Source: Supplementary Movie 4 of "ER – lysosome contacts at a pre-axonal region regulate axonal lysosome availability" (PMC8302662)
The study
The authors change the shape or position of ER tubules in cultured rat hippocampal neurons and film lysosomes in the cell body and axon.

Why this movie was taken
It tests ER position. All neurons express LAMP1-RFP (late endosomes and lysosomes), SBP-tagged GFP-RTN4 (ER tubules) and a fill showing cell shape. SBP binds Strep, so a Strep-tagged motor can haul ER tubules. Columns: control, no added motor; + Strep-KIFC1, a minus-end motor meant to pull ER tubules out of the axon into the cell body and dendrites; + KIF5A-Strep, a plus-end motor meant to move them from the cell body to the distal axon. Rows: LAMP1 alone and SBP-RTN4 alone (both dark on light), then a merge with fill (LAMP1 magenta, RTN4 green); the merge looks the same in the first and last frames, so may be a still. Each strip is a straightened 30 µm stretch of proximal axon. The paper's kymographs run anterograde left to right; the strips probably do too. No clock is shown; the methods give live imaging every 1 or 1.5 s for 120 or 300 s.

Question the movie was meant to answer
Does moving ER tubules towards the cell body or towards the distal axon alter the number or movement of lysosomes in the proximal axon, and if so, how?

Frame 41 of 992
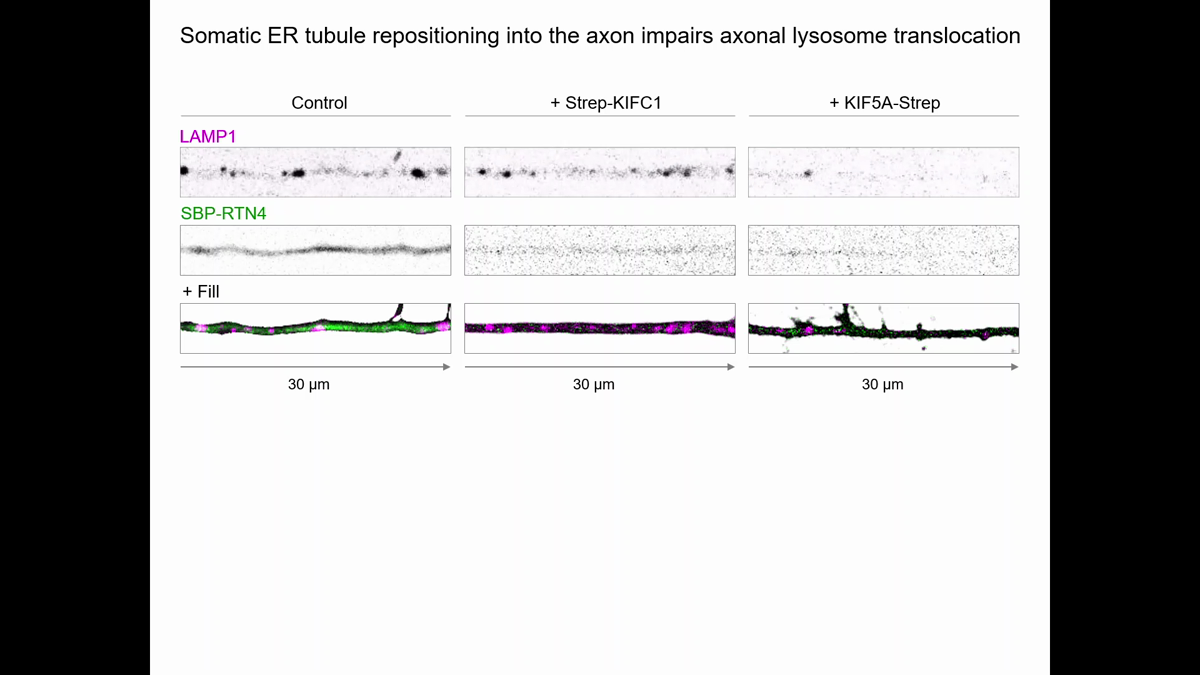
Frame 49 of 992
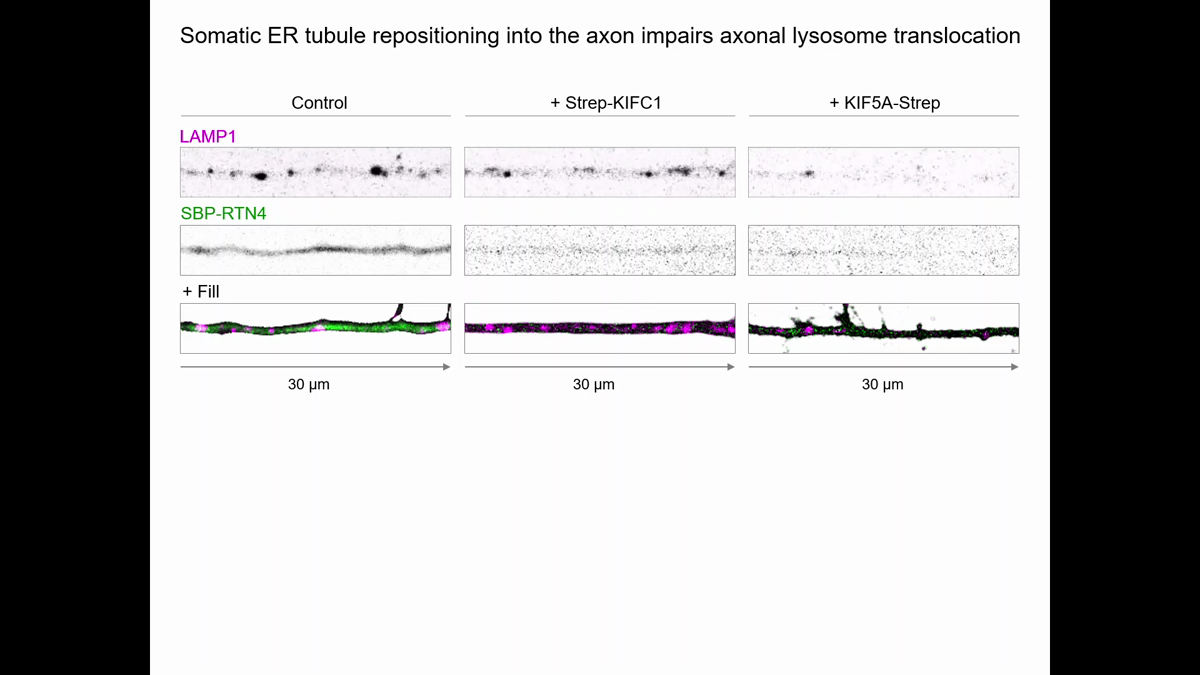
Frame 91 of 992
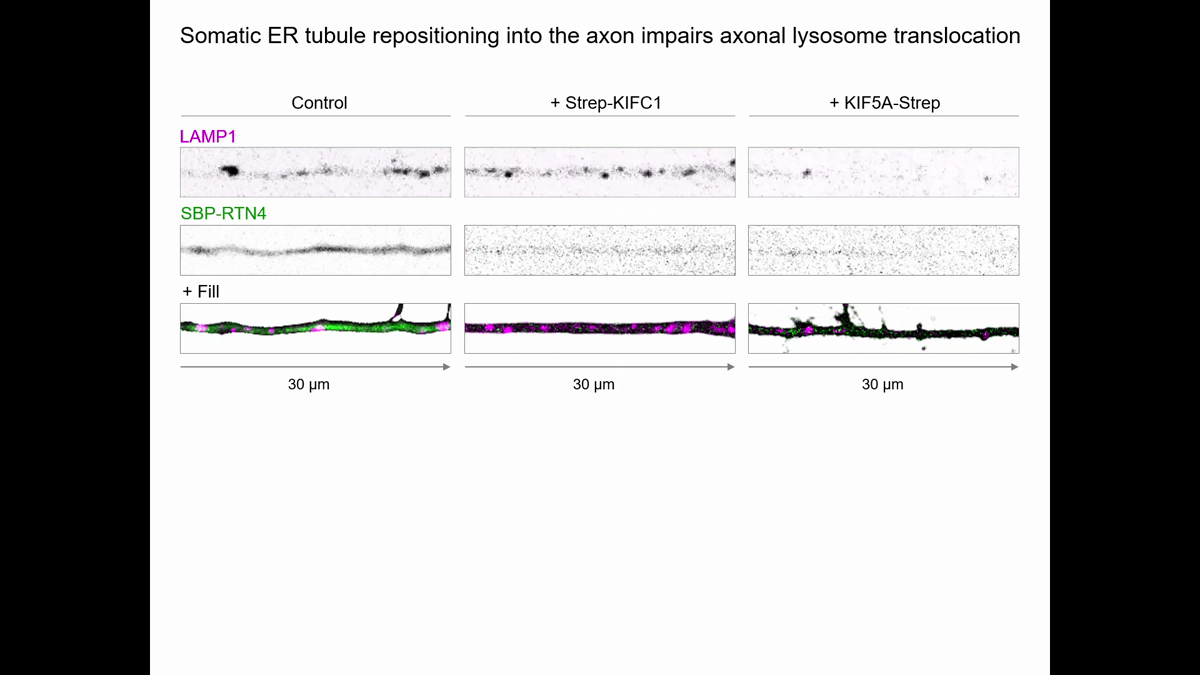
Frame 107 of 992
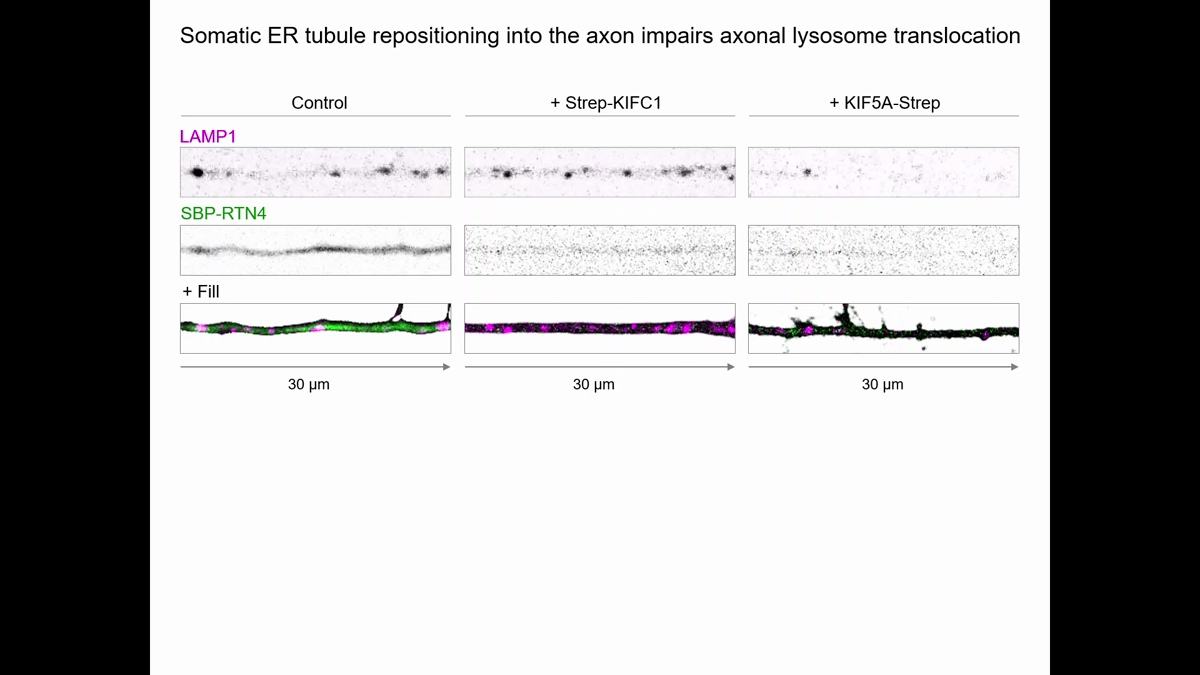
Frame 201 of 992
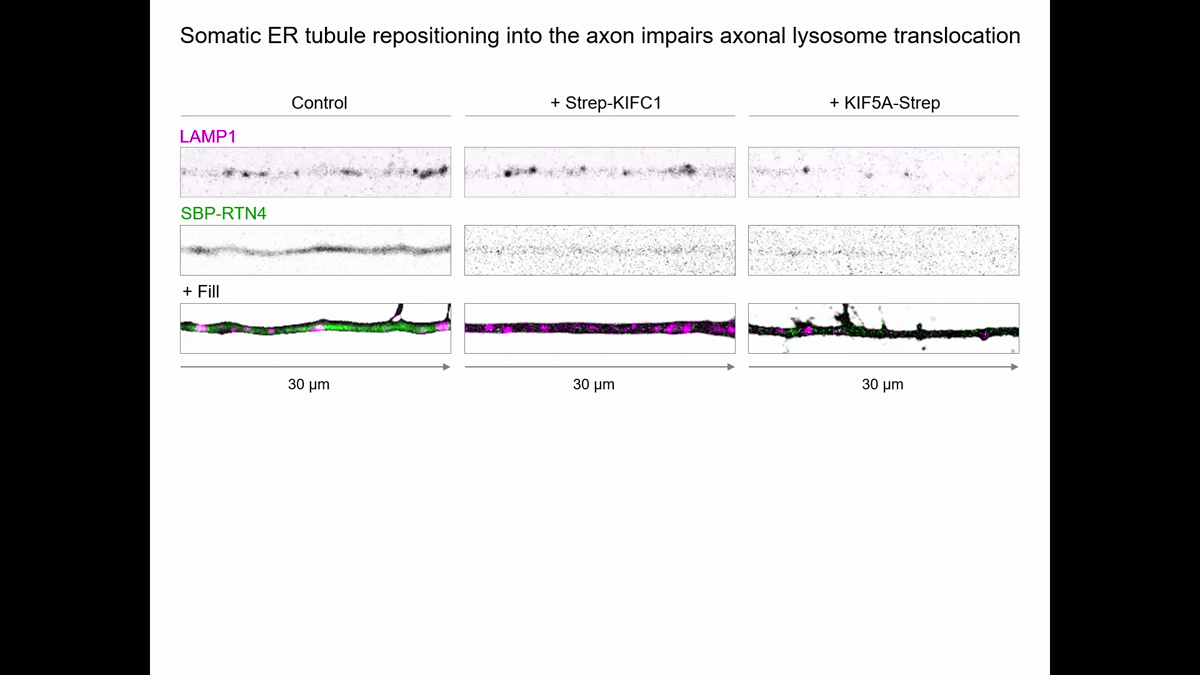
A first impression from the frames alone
Inward-only lysosome traffic in the KIF5A axon: return traffic persists with no detected entry from the cell body. Seen: LAMP1 puncta run toward the cell body in at least five episodes (about frames 185–245, 217–279, 275–329, 395–447, 871–911). No outward run was found, while the control and KIFC1 axons both show repeated outward entries. KIFC1 and KIF5A both lack labelled ER here, so local ER loss alone does not readily explain the difference. Inference: somatic release or loading onto plus-end motors fails while dynein transport survives. The inward carriers then need a source, either an older distal pool that should run down or distal maturation of late endosomes and autophagosomes. The loss of outward traffic fits the authors' title; the persisting inward supply is the part worth pursuing.

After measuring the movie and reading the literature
Lysosomes return when few leave the cell body
When a motor drags the endoplasmic reticulum out of a rat neuron's cell body, the one axon filmed shows lysosomes coming back but none detected going out; the paper's own graph of 20 such neurons already plots the imbalance, with some outward runs in some cells.

Lysosomal puncta in the one KIF5A-Strep axon filmed are seen moving only towards the cell body. Kymographs show six inward runs, covering all five episodes first listed, and no outward one. A detector treating both directions alike found 1565 inward pixels and none outward, while control and KIFC1 axons scored both ways.

How strong is the absence? It has limits. Inserted outward runs at 0.8-1.7 µm/s and 40 grey levels were recovered in 20 of 20 trials, but at 3 µm/s in only 1 of 10, and some control outward runs are that fast. Inward runs here are about 0.28 as bright as those in the other strips. Control and KIFC1 traffic dimmed by that factor on the same axon rows still gave outward signal; control traffic dimmed to 0.15 gave none. So outward traffic at a normal rate and matched brightness is ruled out, whereas a few fast, dim carriers are not.

The finding is already in the source. Fig. 2d prints this axon's kymograph, and Fig. 2e plots 20 such neurons. Outward events are zero or one in 14 of 20 and two to eight in 6 of 20; inward events are mostly three to six, with three neurons at zero. Control has about 14 each way. The condition is therefore inward-biased, not inward-only, and inward traffic itself falls to about a third. The text calls this a drastic reduction of bidirectional movement, and the authors told reviewers that less entry subsequently lowers return. Only the excess of return over entry goes unremarked in what I read. RTN4+DP1 and P180 knockdown plots show no comparable bias.

The likeliest account is the authors': entry from the cell body is impaired. Their KIF5A cell bodies hold fewer, larger and less motile lysosomes (Supplementary Fig. 3b-f). Continued inward transport by dynein is inferred; no motor was tested. Other papers describe outward LAMP1 carriers as smaller and inward ones as including matured lysosomes and amphisomes, which would make a residual inward stream expected and outward carriers harder to see.

The source of the inward carriers is untested. Distal maturation, a draining older pool and missed outward carriers all fit. Motor excess is also open: mitochondrial polarity is unaltered (Supplementary Fig. 2h), but I found no KIF5A lacking Strep. The observation stands for this axon, the wider reading is partly supported, and novelty is low.

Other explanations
1. Outward carriers present but too dim or fast. For: 3 µm/s runs at 40 grey levels recovered in 1/10, dimmed control lost at x0.15; outward carriers are reported to be smaller. Against: matched x0.28 dimming keeps control-rate and KIFC1-rate traffic visible, and the authors' counts also show a fall. About 0.25 that missed carriers are the main cause of the zero in this axon; a normal outward rate is unlikely.

2. This cell is at the extreme. 6 of 20 KIF5A neurons show 2-8 outward events, so 'inward-only' does not hold for the condition. About 0.9 that this qualification is right.

3. Excess KIF5A, rather than ER displacement. Reviewer asked about space and available motors; authors answered with unaltered mitochondrial polarity (Supplementary Fig. 2d, h), which measures distribution, not motor supply to lysosomes. No KIF5A-without-Strep control found. About 0.25 as contributor.

4. Strip reversed. Methods state anterograde left to right, the same cell is in Fig. 2d. About 0.03.

5. Drift or bleaching. The 11.3 µm punctum stays put; the brightest falls only 173 to 147. About 0.03.

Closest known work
Nearest: PMC8302662 (source, opened): same axon, same kymograph, same population plot. Left as new: only the remark that inward exceeds outward, which the plot already contains.

PMC7478246 (opened, passages): BORC (myrlysin) knockout prevents LAMP1-RFP transport into hippocampal axons; other perturbation, no residual inward count in the passages read.

PMC11156585 (opened, passages): outward lysosome-related vesicles smaller and less acidic; inward include lysosomes, autolysosomes, amphisomes; suggests distal maturation.

PMC13734103 (opened, passages): preprint, same directional distinction; KIF1A entry.

PMC9561864 (abstract opening only): reduced outward with sustained inward transport, mitochondria in tauopathy.

PMC5235353, PMC6884526 (abstract openings only): amphisomes and retrograde transport. Searches: checks.

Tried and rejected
First directional filter: dominated by slow motion and jitter, its shuffled null as high as its outward scores; replaced. Off-axon dimming test: too generous for control, superseded by the on-axon version, in which control traffic at x0.15 vanishes. Run-down of inward flux: not decidable; most runs fall in the first half but one starts near frame 850; 1 axon, 300 s. Movie 3 kymographs were judged by eye, not scored. Reversal, drift and bleaching do not explain the pattern.

